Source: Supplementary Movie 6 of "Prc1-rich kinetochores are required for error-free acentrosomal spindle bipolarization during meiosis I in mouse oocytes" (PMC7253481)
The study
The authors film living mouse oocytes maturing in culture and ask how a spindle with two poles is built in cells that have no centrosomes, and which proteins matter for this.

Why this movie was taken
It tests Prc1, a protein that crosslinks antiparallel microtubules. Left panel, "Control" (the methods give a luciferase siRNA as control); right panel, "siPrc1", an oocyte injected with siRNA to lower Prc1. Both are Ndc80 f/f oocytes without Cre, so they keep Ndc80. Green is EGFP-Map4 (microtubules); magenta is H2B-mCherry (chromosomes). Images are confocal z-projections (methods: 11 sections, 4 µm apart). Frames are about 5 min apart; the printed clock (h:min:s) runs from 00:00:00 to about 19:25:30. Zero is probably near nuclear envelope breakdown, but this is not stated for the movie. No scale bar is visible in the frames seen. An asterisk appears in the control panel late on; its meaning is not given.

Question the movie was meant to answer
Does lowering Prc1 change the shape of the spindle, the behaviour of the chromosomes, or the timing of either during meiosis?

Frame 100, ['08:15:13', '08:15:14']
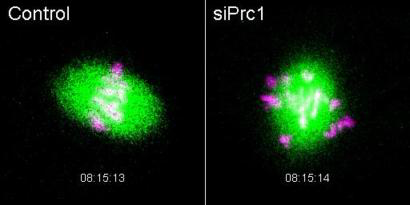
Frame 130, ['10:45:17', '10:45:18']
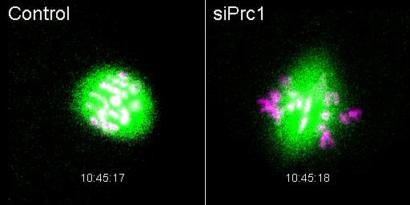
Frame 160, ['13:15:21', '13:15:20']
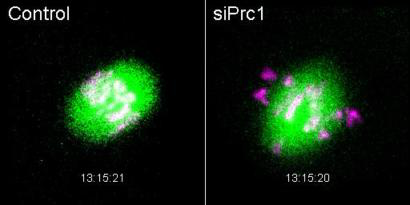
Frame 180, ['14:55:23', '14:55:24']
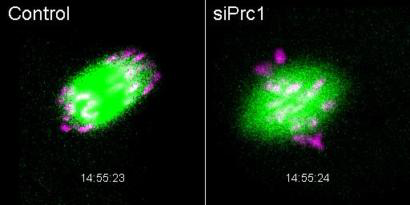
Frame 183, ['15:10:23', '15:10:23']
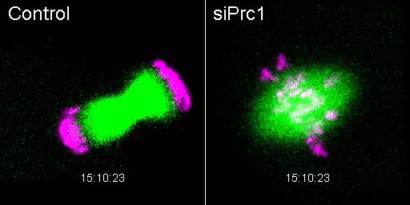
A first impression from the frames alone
Two bivalent populations persist for about 12 h: stretched inside the spindle, uncongressed at the flanks. Seen: from about 7 h, central bivalents are drawn out in parallel along the spindle axis, while others stay outside the dense EGFP-Map4 at both flanks until the end, with only occasional exchange. The spindle meanwhile keeps enlarging. It is stubby at 8-9 h and a long lemon shape by 17-19 h, so shape partly recovers and the flank chromosomes do not. Known: partial loss of kinesin-5 gives a similar inner/outer difference (cited in the summary). Inference: bivalents caught inside the ball when the axis forms may biorient, while those at the surface are stranded by too few lateral bundles. Position at bipolarization, more than the chromosome itself, would then set fate. Flank chromatin alone is not abnormal, since the control has some at 5-9 h and in meiosis II; its amount and persistence stand out. One oocyte, knockdown not measured.

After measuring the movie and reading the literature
Without enough Prc1, outer chromosome pairs stay unstretched
In one mouse egg cell with lowered Prc1, about half of the chromosome objects inside the spindle are drawn out along its axis but fewer than one in twelve at its outer edge are, for about twelve hours, which resembles the published effect of having too little of the motor Kif11.

What could not be tested comes first. The claim that a chromosome pair's position when the axis forms decides its fate needs pairs followed to the end: of 14 peaks at frame 92, 6 could be followed for an hour and none to the end. Biorientation, attachment errors and checkpoint signalling need markers this movie lacks.

The observation itself holds, in one oocyte. A mouse oocyte starts with its chromosome pairs around a ball of microtubules. As the siPrc1 ball becomes bipolar, late, pairs inside are drawn out along the axis: 376 of 792 inner objects against 43 of 573 outer ones, with inner longer in 124 of 150 frames. Before the axis forms there is no difference, 17 of 34 frames. In the control outer objects do stretch, 22 of 71 against 94 of 255 inner. Matching the control for spindle shape does not reproduce the gap, but the clean match has only 7 frames and the late one is probably tilted. Chromatin outside the spindle contour stays at 12-21% in siPrc1 against 0-3% in the control; a stricter contour narrows the early gap. Ball-stage controls normally have outside chromatin, 21-29% in Movie 9, and lose it, so it is the persistence that stands out. The spindle does not grow steadily: it is flat until about frame 170.

Exchange is occasional, as the first reader said: 21 radial crossings in 95 tracks, 7 sustained, 6 of these inward. I first reported more by mixing in movement towards poles. The inward bias, and the fall in flank peaks late, also fit slow ordinary congression. One rod seems to leave and join the flank. So position goes with stretching; cause and direction are open.

The source paper shows this oocyte in Fig. 3a and reports late bipolarity, misalignment and checkpoint-dependent delay in about 30 oocytes, with rescue. Supplementary Fig. 7 has two similar stills, population knockdown, and a rescued oocyte still with some edge chromosomes. Fig. 4d's siPrc1 oocyte lacks Ndc80 and does not bear on it. No inner/outer description was found.

The nearest paper, from the same group, shows this pattern in Kif11-haploinsufficient oocytes, with kinetochores and merotely measured. What remains new is the Prc1 case. It differs from human mitosis, where acute PRC1 removal affects mainly inner kinetochores.

Next: score the existing 3D stacks of about 30 siPrc1 oocytes by radial position, with the rescue, against Kif11 loss at matched aspect ratio. If outer pairs fail equally, weak bipolarity is enough and Prc1 has no special outer role.

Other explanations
(a) Prolonged ordinary prometaphase. For: outer bivalents normally stretch later (PMC12457643 citing Takenouchi 2024); control spindles carry 21-29% outside chromatin in the ball stage; 6 of 7 sustained crossings are inward and flank peaks fall from about 4-5 to 3 per frame, as slow congression would give. Against: not cleared after 12 h. ~20% as the whole story.
(b) Cause reversed: failed attachment puts a bivalent outside. For: pole excursions at frames 124-127 and 189-195, and a rod that seems to leave the spindle and join the flank (frames 124-130; one event, identity by eye). Against: only 1 sustained outward radial crossing. ~30% as contributor; untested.
(c) Projection or display artefact. z-steps of 4 um can hide tilt, and some 'inner' objects may lie above or below the spindle; but outside in xy is really outside, and the gap is absent before the axis forms (17/34 frames). <5%.
(d) One odd oocyte or off-target. Against: about 29 of 31 siPrc1 oocytes misaligned (94% read by eye from the Fig. 3c bar), 2 similar stills, second siRNA alike (data not shown). The misalignment score is not the radial pattern itself. ~15%.

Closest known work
Nearest: PMC12457643 (opened). Kif11-haploinsufficient mouse oocytes: partly bipolar spindle, inner bivalents stretched, outer not, merotely favoured outside, anaphase delayed or blocked. Same cell and pattern; different gene, with 3D kinetochores and many oocytes. The passages returned for PRC1 searches described no Prc1 test. What is left as new: the same pattern after Prc1 RNAi, its persistence to 19 h in one oocyte, and a measured inner/outer contrast.
PMC7253481 (source, opened): Prc1 RNAi misalignment and delay; no radial analysis found.
PMC7924949 (opened): acute PRC1 removal in human mitotic cells displaces mainly inner kinetochores and lowers inter-kinetochore distance; long-term siRNA causes no misalignment. Same protein, opposite spatial bias, different division and timing.
Takenouchi 2024 (not opened; searches in a check and 37 did not find it) is known only through PMC12457643.

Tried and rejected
My own first claim that frequent exchange speaks against commitment: the 43 crossings mixed in pole-ward position; radial-only tracking gives 21 in 95 tracks, 7 sustained, which agrees with the first reader's 'occasional'. The first report's '4-10 times control' ratio: dropped, since the control is 0.00 late and the gap depends on threshold. Fate test: cannot be run, 0 of 14 peaks tracked from frame 92 to the end. Continuous enlargement: flat to about frame 170. Late recovery of flank chromosomes: partly the spindle widening. Repeated frames, saturation and falling total signal: not the cause.

